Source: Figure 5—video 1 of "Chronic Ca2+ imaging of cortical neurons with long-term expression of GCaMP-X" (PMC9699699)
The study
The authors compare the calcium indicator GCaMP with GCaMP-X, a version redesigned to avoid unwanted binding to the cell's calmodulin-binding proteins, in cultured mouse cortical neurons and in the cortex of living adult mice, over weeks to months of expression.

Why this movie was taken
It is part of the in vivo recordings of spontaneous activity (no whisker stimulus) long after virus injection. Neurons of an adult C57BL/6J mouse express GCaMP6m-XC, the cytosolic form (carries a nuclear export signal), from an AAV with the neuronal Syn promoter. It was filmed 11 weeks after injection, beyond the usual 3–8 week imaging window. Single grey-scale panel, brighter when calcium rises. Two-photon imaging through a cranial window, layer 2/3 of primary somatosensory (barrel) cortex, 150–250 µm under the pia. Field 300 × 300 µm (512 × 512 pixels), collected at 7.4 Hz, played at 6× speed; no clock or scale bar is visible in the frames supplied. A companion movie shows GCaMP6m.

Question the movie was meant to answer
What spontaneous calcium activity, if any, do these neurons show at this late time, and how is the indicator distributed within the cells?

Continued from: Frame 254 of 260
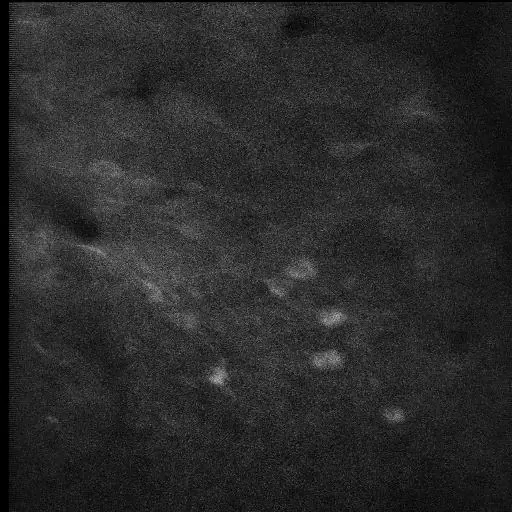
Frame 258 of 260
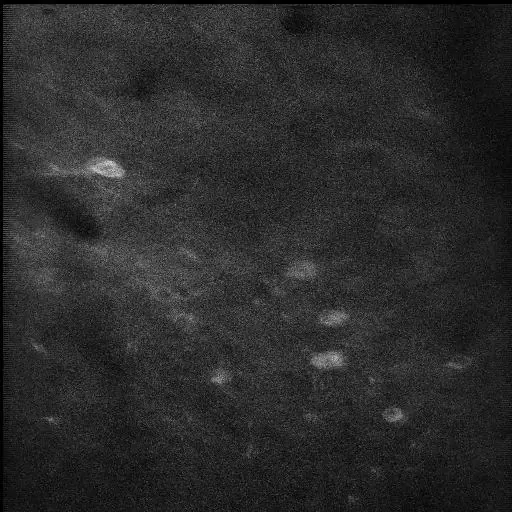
A neuron beside the vessel, on the side away from the cluster, fires a burst as the brain settles back toward its earlier position. It has been visible here as a dim, steady ring throughout the recording without a transient, so this is its first clear event and not a cell drifting into the plane. Blurred by motion for about 0.4 s, its soma then, within one sample (about 0.14 s), becomes bright together with a long process, probably a dendrite loaded by back-propagating spikes. Neurites and cell outlines elsewhere sharpen in that same sample and soften again in the next, yet this soma brightens further, which favours real calcium entry.

The small neuron near the oval cell remains bright, its brief dimming coinciding with the blur, so its calcium load persists. The weak rise of the repeat-firing neuron and its neighbour is ending. The oval cell, steady until now, brightens by about half and starts to fall back; this may be a brief response, but tissue motion at the same moment leaves it uncertain.

Even as it brightens, the active soma keeps a darker nucleus inside a bright ring. The upper cluster cell's ring also reappears briefly, confirming that its loss was motion blur. Both fit continued nuclear exclusion at 11 weeks.

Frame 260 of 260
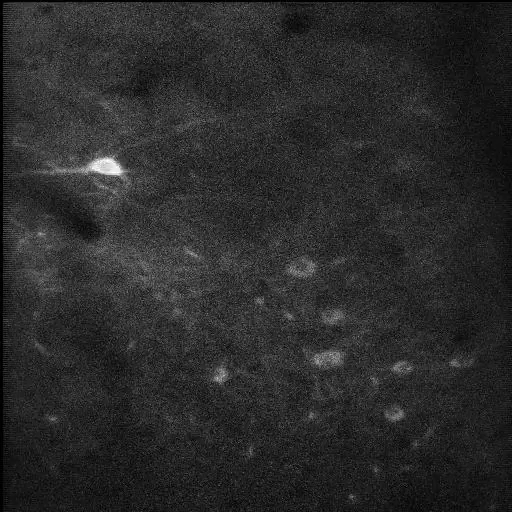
The neuron beside the vessel is probably still firing as the recording ends, with calcium building through its soma and proximal dendrites. Its soma gains about two-thirds again over two samples (about 0.27 s), reaching roughly six times its resting signal, its long process fills with it, and fine dendrites curve out beneath it. Outlines sharpen generally as motion subsides, but the upper cluster cell gains little brightness and the oval cell is falling back, so so large a local rise favours spike-driven entry. Its decay falls after the movie ends.

The small neuron near the oval cell persists and sharpens, so its calcium has not yet cleared and its recovery also lies beyond the recording. A small ring-shaped cell appears beyond the oval cell, perhaps another late riser or an outline regained.

The active soma's interior is only slightly dimmer than its rim, weaker evidence for exclusion than the clear rings elsewhere. Overall, at 11 weeks these neurons show repeatable, mostly reversible transients, some single and many in small overlapping groups, and largely cytosolic sensor.

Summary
Layer 2/3 neurons fire in brief bursts. Spikes open calcium channels, GCaMP6m-XC brightens as calcium rises, and pumps and exchangers then restore rest. Over about 35 s (7.4 Hz, assuming every acquired frame is kept), most visible neurons did this more than once. The neuron left of the central cluster had strong transients from about 0.8, 8.6, 18.7 and 26 s, with weak ones between. The edge neuron rose six times, at first every 4–5 s, and the neuron between vessel and cluster five times. The compact cell was clearing calcium at the start and burst again near 15 and 28 s. The triangular, spindle, lower cluster and neighbouring cells also rose fast and fell slowly, while the upper cluster cell between them kept the same ring, so these are transients rather than refocusing. A spindle-shaped neuron beyond the vessel fired near 29 s, followed by a near-quiet spell around 32–33 s, and a previously steady neuron was still rising at the end. Onsets took about 0.1–0.8 s; most decays had time constants of roughly 0.7–1.6 s.

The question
The movie answers it largely. Spontaneous activity at 11 weeks is clear: individual neurons show reversible transients, most repeatedly, and small groups fire together without the whole field joining in. Frames 7–68 show a rise, recovery and second rise in one cell; frames 101–115, 140, 194–205 and 212 show groups. The sensor appears mainly cytosolic: cluster, triangular, spindle and repeat-firing cells keep dark nuclei (frames 1, 68, 101, 189), even near peak calcium. The oval cell, compact cell and last neuron look fuller and remain ambiguous without a nuclear marker. The companion GCaMP6m movie has several filled somata, the brightest of which barely change, though other cells there do rise; two single fields, differing in expression time and brightness, cannot prove an advantage.

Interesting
1. Thin processes dimmed before their somata (frames 17, 101, 171–189, 205). In the repeat-firing neuron the dendrite lost half its signal in about 0.3–0.9 s, the soma in about 1.6–2.3 s. More membrane per volume speeds calcium decay in thin structures (PMC2034355). I am fairly sure of the order, less of the cause, because weaker dendritic signals drop into noise sooner. Line scans of soma and dendrite together would test it.

2. The same cells recurred together. The repeat-firing neuron, its neighbour and the edge neuron rose together repeatedly (frames 7, 101, 140, 171), often with the small neuron below; the compact cell and the neuron below the neighbour rose together in both compact-cell bursts (frames 115, 212). Their rises coincided more than in time-shifted comparisons. This suggests small ensembles with shared input; confidence is moderate in so short a recording.

3. Activity tended to rise around small sideways shifts of the tissue, but only weakly, and the group event near frame 140 began before its shift. Arousal or movement may both recruit neurons and displace the brain. Confidence is low; tracking whisking, pupil and locomotion would test it.

4. The upper cluster and oval cells stayed steady until a brief rise in the oval cell during late motion. They could be silent neurons with high expression or cells with raised resting calcium. A reference fluorophore, electrophysiology and later staining would help.

